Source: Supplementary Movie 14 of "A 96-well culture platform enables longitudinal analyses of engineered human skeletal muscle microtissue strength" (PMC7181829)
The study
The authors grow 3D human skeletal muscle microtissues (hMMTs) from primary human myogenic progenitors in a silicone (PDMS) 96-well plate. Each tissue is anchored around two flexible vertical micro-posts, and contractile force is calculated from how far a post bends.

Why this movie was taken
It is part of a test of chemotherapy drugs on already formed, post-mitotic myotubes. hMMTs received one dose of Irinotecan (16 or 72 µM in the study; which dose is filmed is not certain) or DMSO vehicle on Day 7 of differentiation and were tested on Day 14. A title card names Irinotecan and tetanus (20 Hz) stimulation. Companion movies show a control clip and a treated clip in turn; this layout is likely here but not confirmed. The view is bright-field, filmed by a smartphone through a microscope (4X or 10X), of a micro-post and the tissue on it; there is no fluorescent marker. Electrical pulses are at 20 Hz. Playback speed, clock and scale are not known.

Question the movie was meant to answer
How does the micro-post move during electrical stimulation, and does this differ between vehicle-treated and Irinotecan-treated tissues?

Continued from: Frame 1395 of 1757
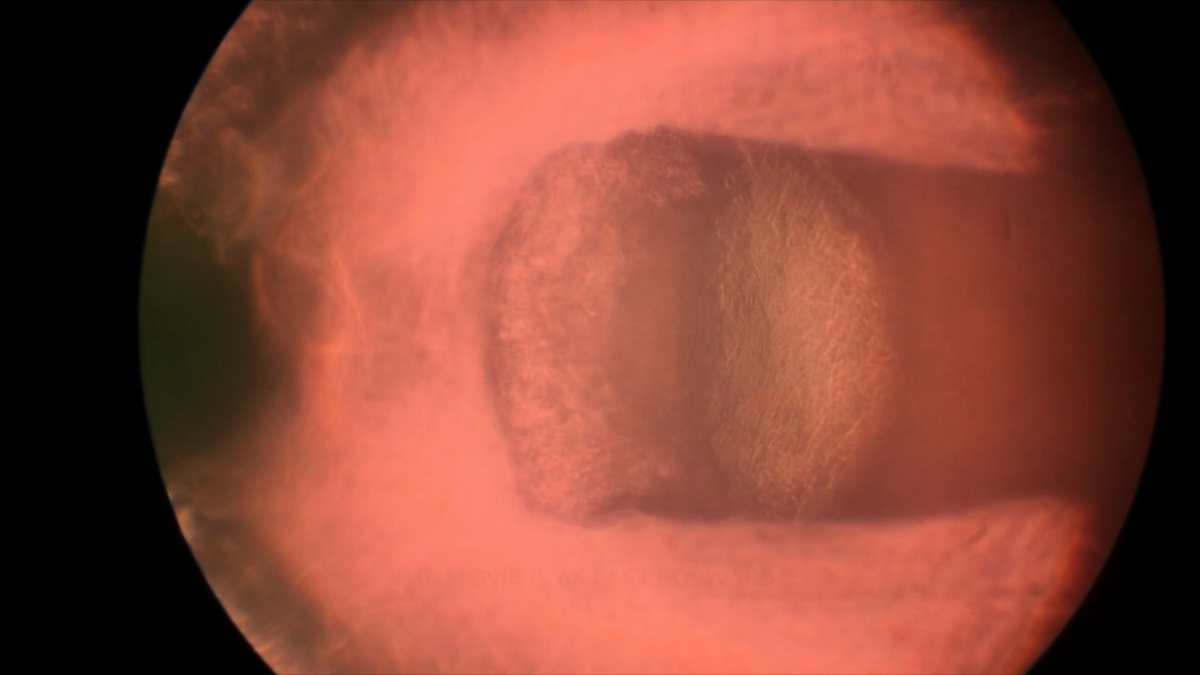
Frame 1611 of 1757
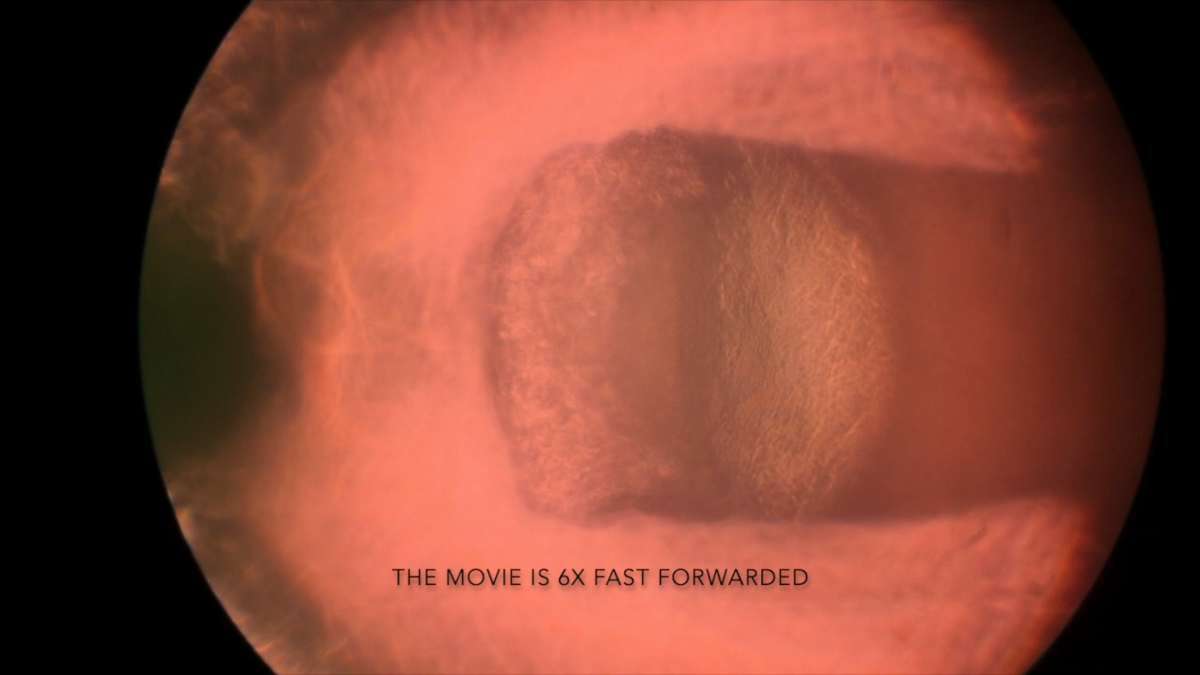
The muscle given 72 µM Irinotecan contracts almost imperceptibly: after about 40 quiet frames its post makes three tiny inward shifts, each lasting roughly 20 frames and then released, while the surrounding well stays put. Each moves the post by only about 0.1 to 0.2% of its width, close to a hundredth of the control's bend and about a fortieth of the 16 µM tissue's. By eye the post looks still.

The shifts have the shape of a tetanus: a fast start, a slow climb and a quick release. They come at nearly even intervals, so 20 Hz trains were probably delivered and a small remnant of myotubes probably still releases calcium and forms cross-bridges. A passive effect of the electric field on tissue or bath cannot be fully excluded.

The band stays continuous and on the post, so detachment is not the obvious cause of the weakness. Probably most myotubes have died and left matrix behind, or survivors have too little membrane excitability, calcium release or intact sarcomere. Release is nearly complete each time, so there is no sign of developing contracture; a fixed contracture from earlier cannot be excluded without the post's unloaded position.

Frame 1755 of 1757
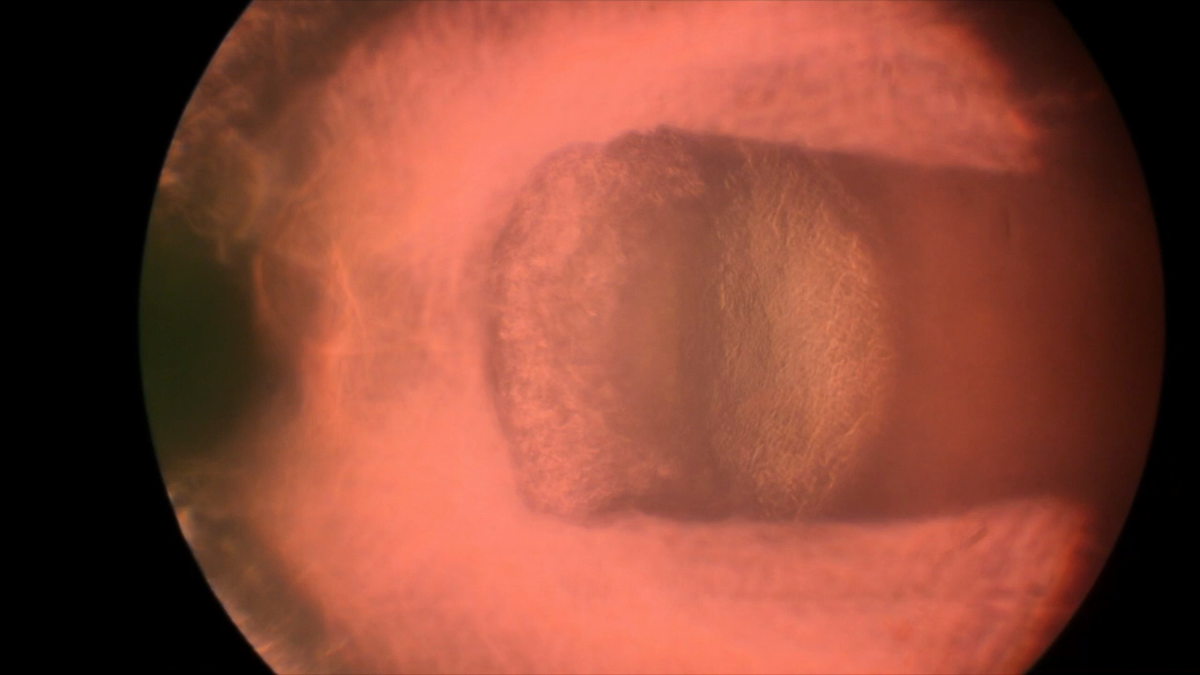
The muscle given 72 µM Irinotecan makes two more tiny pulls before the end, each again about 0.1% of the post's width and too small to see by eye. They rise, hold and release like the three before, on a similar schedule, so the myotubes' response is severely reduced rather than absent. Measured from the preceding rest, the last pull is roughly 40% smaller than the first, although slow drift of the view makes fatigue uncertain at this scale.

The band remains intact on the post, again pointing away from lost anchorage. Myotube death that leaves a few working cells in matrix, or survivors with weakened excitation, calcium release or sarcomeres, would look alike here; viability or calcium imaging could separate these. A passive response to the field is a less likely alternative.

Across the movie each tissue makes five pulls, bending the post by about 16% of its width at first in the control, 7% at 16 µM and 0.2% at 72 µM. That order is consistent with dose-dependent loss of active force, but one tissue per condition cannot establish it.

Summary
The myotubes pull on flexible silicone posts. Membrane depolarisation normally triggers calcium release, cross-bridges shorten the sarcomeres, and the post bends; when SERCA clears calcium, the post recoils. The movie shows only the mechanical end of this chain.

Each tissue makes five pulls, and the post's margin and inner surface move together, as expected for a bending post. The control muscle (frames 403–783) bends its post by about 16% of the post's width at first and 14% by the fifth pull. The 16 µM Irinotecan muscle (955–1234) manages about 7%, fading to 5.5%, and recoils fully. The 72 µM muscle (in view from 1393) keeps an intact band and looks still, but its post makes five tiny pulls of 0.1 to 0.2% of its width, while the well stays fixed. Most of its active force is gone, but probably not all of it.

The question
Yes, the movement differs. In presumed 20 Hz trains every post moves inward quickly, creeps further until the train ends, and recoils. The first pull at 16 µM is about 44% of the control's, and at 72 µM about 1%. The 72 µM deficit is far outside anything else filmed. The 16 µM deficit is less secure: untreated controls in four companion movies of this study bend their posts by only about 5–10% of post width, so 16 µM falls within the range of controls and this movie's control is unusually strong. Pulse delivery is not shown, though five tetanus-shaped pulls in every tissue imply it. Vehicle treatment of the control is inferred, and one tissue per condition cannot establish a dose effect.

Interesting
The 72 µM muscle keeps its band and a trace of tetanus-shaped contraction (pulls near 1440, 1495, 1555, 1615 and 1692). A few surviving myotubes, or many feeble ones, could do this; a passive response to the field is possible but would not obviously have this shape. Confidence is high that the motion is real, moderate that it is muscle. Viability staining, calcium imaging and a myosin blocker would separate these.

The 16 µM muscle releases faster than the control: about 3–5 frames from the end of the hold to half return, against roughly 7–11. Calcium reuptake may be spared, so any deficit would probably lie in force generation. Confidence is moderate to low, since small bends recover sooner. Calcium and force recordings with sarcomere staining could test it.

Successive pulls weaken: by about 14% over five pulls in the control and 23% at 16 µM. Companion controls fade by about 10–36%, so this looks like ordinary fatigue of these young myotubes rather than a drug effect. Falling calcium release or cross-bridge force could cause it; longer rests between trains with calcium imaging would tell.

